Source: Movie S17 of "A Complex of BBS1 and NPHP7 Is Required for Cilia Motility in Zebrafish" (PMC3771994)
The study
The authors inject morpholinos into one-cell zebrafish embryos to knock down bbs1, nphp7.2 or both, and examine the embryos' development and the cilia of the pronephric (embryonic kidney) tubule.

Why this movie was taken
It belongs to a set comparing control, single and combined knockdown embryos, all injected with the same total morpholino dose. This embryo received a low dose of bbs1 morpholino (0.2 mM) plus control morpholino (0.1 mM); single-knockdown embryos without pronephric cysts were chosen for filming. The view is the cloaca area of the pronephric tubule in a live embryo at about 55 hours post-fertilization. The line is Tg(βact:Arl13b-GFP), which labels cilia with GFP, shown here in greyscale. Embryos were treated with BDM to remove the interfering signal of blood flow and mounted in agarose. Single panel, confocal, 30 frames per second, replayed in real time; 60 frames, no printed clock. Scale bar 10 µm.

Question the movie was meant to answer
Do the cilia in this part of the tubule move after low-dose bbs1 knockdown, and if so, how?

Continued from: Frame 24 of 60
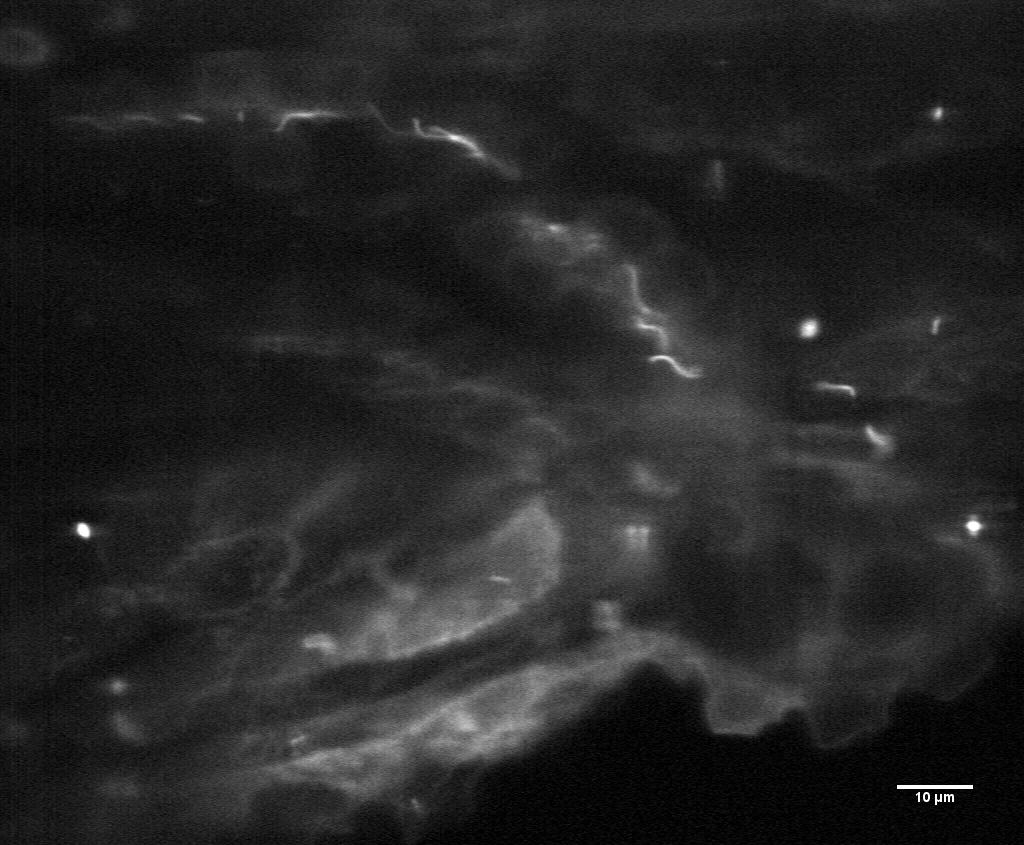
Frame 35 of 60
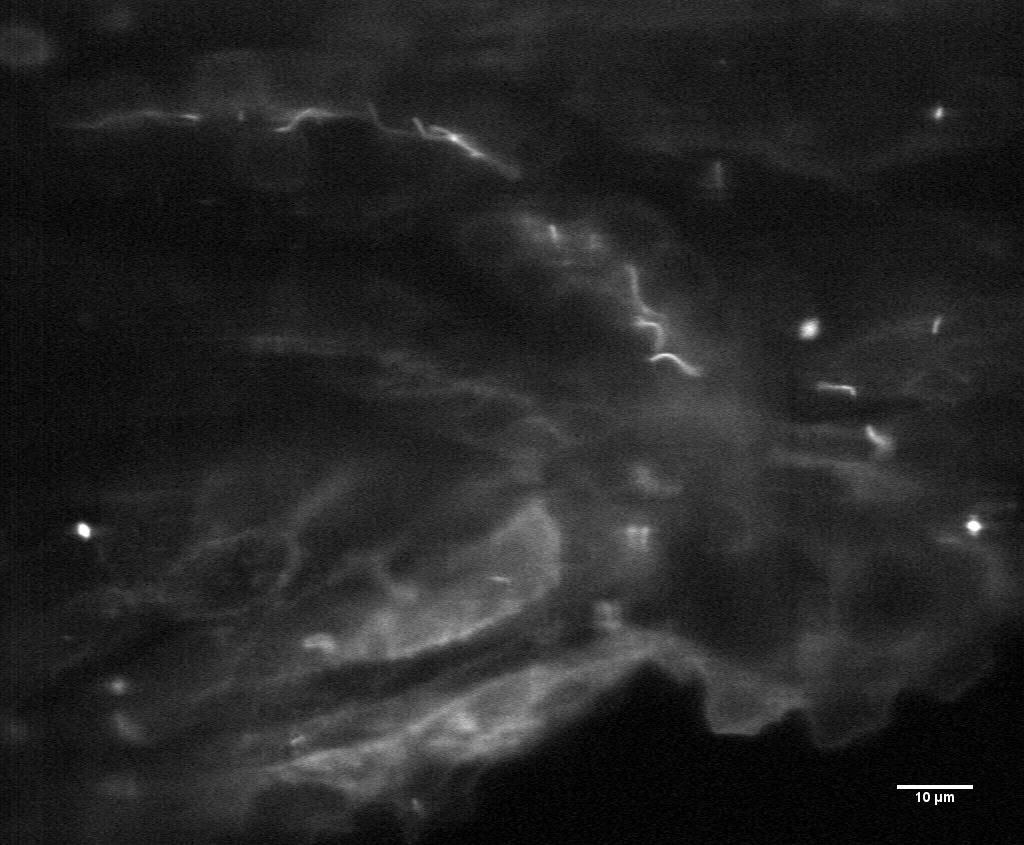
The tubule cilia have now beaten for more than a second with bases, visible lengths and surrounding tissue unchanged, so partial bbs1 knockdown leaves dynein-driven motility steady here. The last cilium keeps its three-shape sequence, but at matching points its bends sit closer to the base again: the mid-shaft trough now appears where the near-base arch and outer trough used to fall. Drift continuing in one direction favours a rhythm slightly off the three-frame repeat over a changed beat shape: just under 20 Hz if waves run base to tip, or just over 10 Hz if they run the other way.

The next cilium upstream still alternates hook and trough, and has slipped by about half a turn a second time, so it probably runs steadily but slightly off 15 Hz. The paired strands are again parting and closing on alternate frames, as expected if their rhythm is also somewhat off 15 Hz and the alternation fades and returns. They hook in the same frames as that cilium, but so brief a match may reflect similar rates without coupling.

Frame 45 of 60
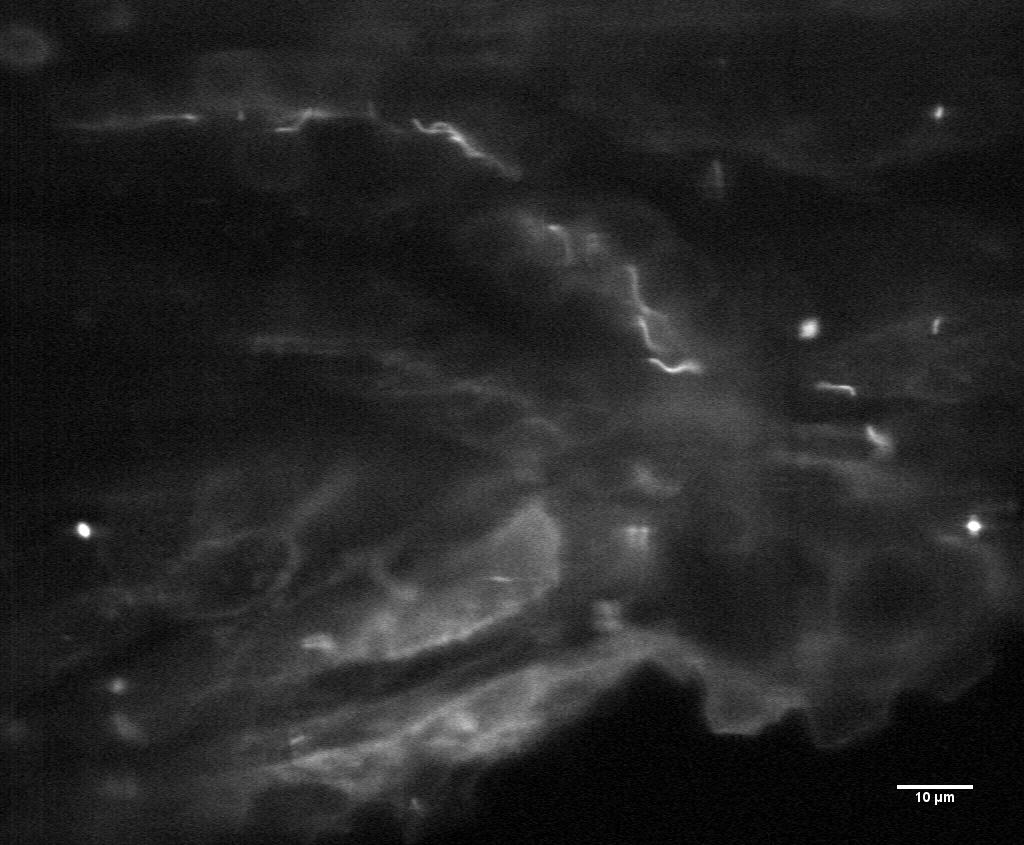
The tubule's cilia are still beating about 1.5 s into the recording, with bases fixed, visible lengths unchanged and no widening of the lumen, so motility survives this low-dose bbs1 knockdown without visible decline. The last cilium still runs from mid-shaft trough to arch to near-base arch with outer trough. At matching points three-frame steps apart, its bends again sit nearer the base, supporting a steady rate just off the three-frame repeat.

The next cilium upstream alternates hook and trough and has slipped half a turn a third time, again over roughly ten frames. If each shift is a single half-cycle, its dyneins cycle at about 13.5 or 16.5 Hz. The paired strands have hooked with it for a while, even after this slip, but two cilia with nearly equal rates would stay in step this long without influencing each other. The match is already loosening: this time the strands hold a shallow hook instead of closing. Similar independent rates therefore remain the simpler reading, with weak coupling through the fluid still possible.

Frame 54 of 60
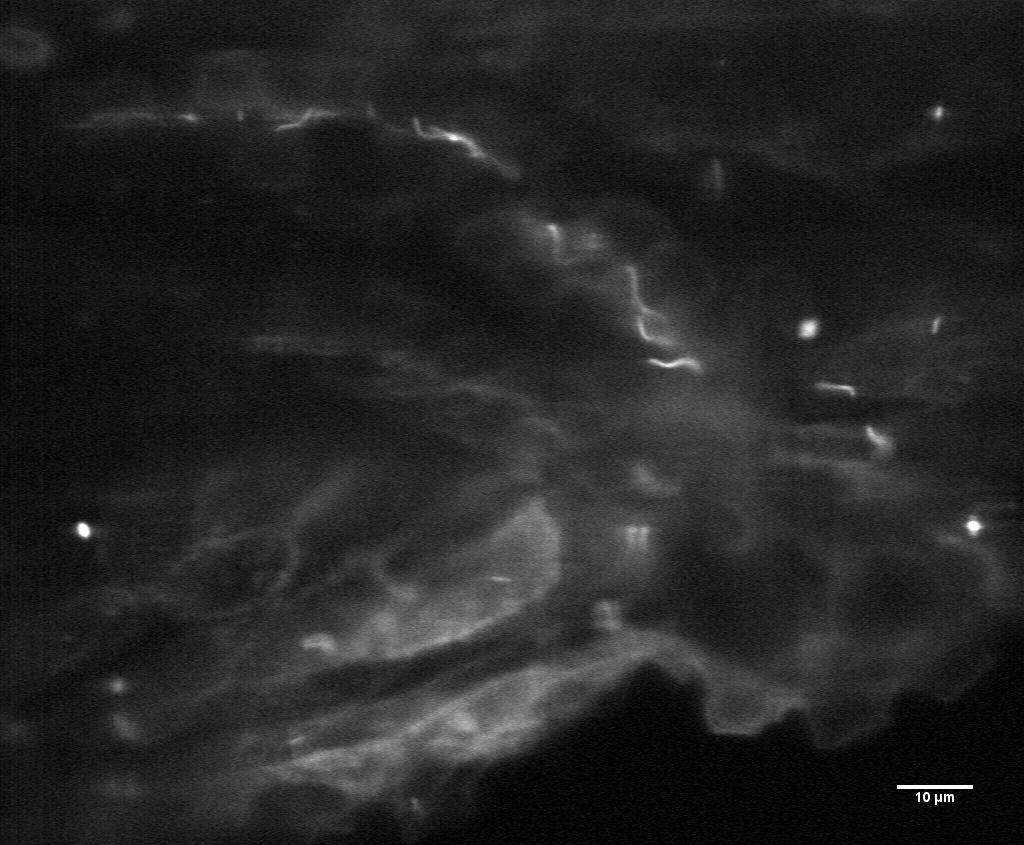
The tubule's cilia are still beating almost 1.8 s into the recording, with bases fixed, visible lengths steady and no widening of the lumen, so the axonemes stay powered after low-dose bbs1 knockdown. The last cilium still turns from mid-shaft trough to arch to near-base arch with outer trough, and back. Nine frames on, its trough lies slightly nearer the base and a fuller arch bends the tip down, so its slow drift against the three-frame repeat continues. The shallower trough probably reflects that phase shift, since the preceding arch is still strong.

The next cilium upstream still alternates hook and trough, but it sags now as it did an odd number of frames ago, so it has slipped half a turn a fourth time. Slips recurring about every ten frames point to a steady rate a little off 15 Hz. The paired strands straighten while it hooks and hook again when it sags, so their earlier match has broken: similar but independent dynein rhythms explain it best, although brief, weak coupling through the fluid remains possible.

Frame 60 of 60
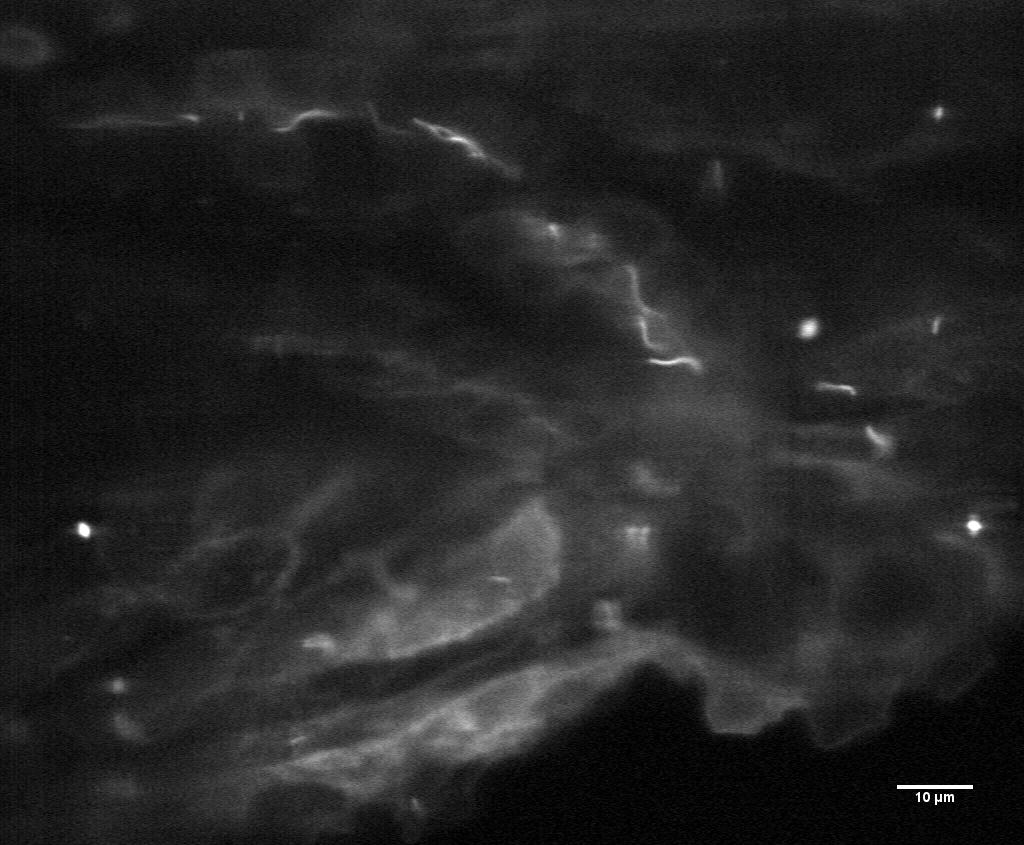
The tubule's cilia are still beating after two seconds, with bases, visible lengths and the narrow lumen unchanged. In this embryo, low-dose bbs1 knockdown therefore leaves axonemes that can assemble, anchor and sustain dynein-driven waves.

The last cilium again passes from trough to arch to near-base arch with outer trough. Its returning trough is shallower and its outer arch sits closer to the base than six frames earlier, with the tip bent down, so the slow drift against the three-frame repeat continues.

The next cilium upstream alternates hook and trough without a new half-turn slip. Its trough now lies slightly farther out, which hints at about 16.5 Hz if waves run base to tip. The paired strands have lately hooked when it hooks, reversing their earlier relation, which again favours independent rhythms.

This movie cannot show whether beat rate or fluid transport is normal: that needs controls, faster sampling and a flow tracer.

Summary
The distal pronephric tubule drives filtrate toward the cloaca with motile cilia, normally bent in waves by dynein that slides microtubule doublets on alternate sides of the axoneme. In this bbs1 low-dose embryo, Arl13b-GFP shows that the cells still build cilia along a narrow lumen, and most that can be followed beat throughout the 2 s recording.

The last cilium before the opening bends around a fixed base, its mid-shaft swinging about 2.5 µm as it cycles through mid-shaft trough, arch, and near-base arch with outer trough. The sequence recurs about every three frames (100 ms), closely at first and then with a slow drift that adds up to about half a cycle by the end. That means about 10.3 Hz, or about 19.7 Hz if bends run from base to tip, as is usual. The next cilium upstream alternates hook and trough but slips half a turn about every 0.36 s, near 0.55, 0.85, 1.2 and 1.55 s, giving about 13.6 Hz, or 16.4 Hz for base-to-tip waves. Paired strands farther up match it only intermittently, and the two differ from each other in rhythm, which supports two cilia. Nothing visibly slows, detaches or dilates.

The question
Yes: cilia in this part of the tubule move, in a sustained, rhythmic wave with reversing bends. The movie answers "do they move" clearly for this embryo. Frames 1 and 2 show the first reversal, frames 1, 4 and 7 show recurrence, and frames 35 and 60 show continued beating with a fixed base and steady visible length. In the companion movies, control-morpholino cilia near the cloaca also reshape from frame to frame, whereas tubule cilia in the high-dose bbs1 embryo hold their shapes and mainly shift with the surrounding tissue, at about 2.6 Hz.

"How" is answered partly. The waveform is visible, but 30 frames per second cannot fix frequency or wave direction. The movie alone cannot show whether beating is normal, whether fluid moves, or how far Bbs1 was depleted. Maternal or residual Bbs1 could sustain it; Bbs1 might also not be needed for dynein-driven bending, though the still cilia at high dose weigh against that unless they are secondary to cysts or toxicity.

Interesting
1. Just upstream of the two best-resolved beating cilia, a dimmer bent shaft keeps the same shape throughout, its brightness varying by about 3%, no more than nearby membrane and against 28% around the last cilium. Its faint outer arm is equally still, despite a neighbour beating beside it. It could be a stiff or immotile cilium, one pressed against the wall, or labelled cell membrane. The stillness is fairly certain; its identity is not. Acetylated-tubulin staining, focal stacks and control embryos would test this.

2. Neighbouring cilia probably run at different rates, with coupling too weak to lock them: apparent rhythms along the file range from about 2 and 4 Hz to 10.3, 13 and 13.6 Hz, though the slow ones may be fast beats sampled too rarely. Confidence is fairly high that the rhythms differ and low on the true rates, because of that sampling and out-of-plane bending. Filming above 200 frames per second and measuring phase along the tubule, with and without more viscous fluid, would test it.

3. About one wave spans the roughly 7 µm last cilium, whose shaft stays largely in focus while its tip blurs. Its beat may be nearly planar, with a fast or out-of-plane tip, although pronephric cilia on multiciliated cells are described as beating like a corkscrew (PMC9844391). Confidence in a planar beat is low from one optical section. Fast volumetric imaging of control and bbs1 embryos, combined with tracer beads, could show whether this form is normal and moves fluid.

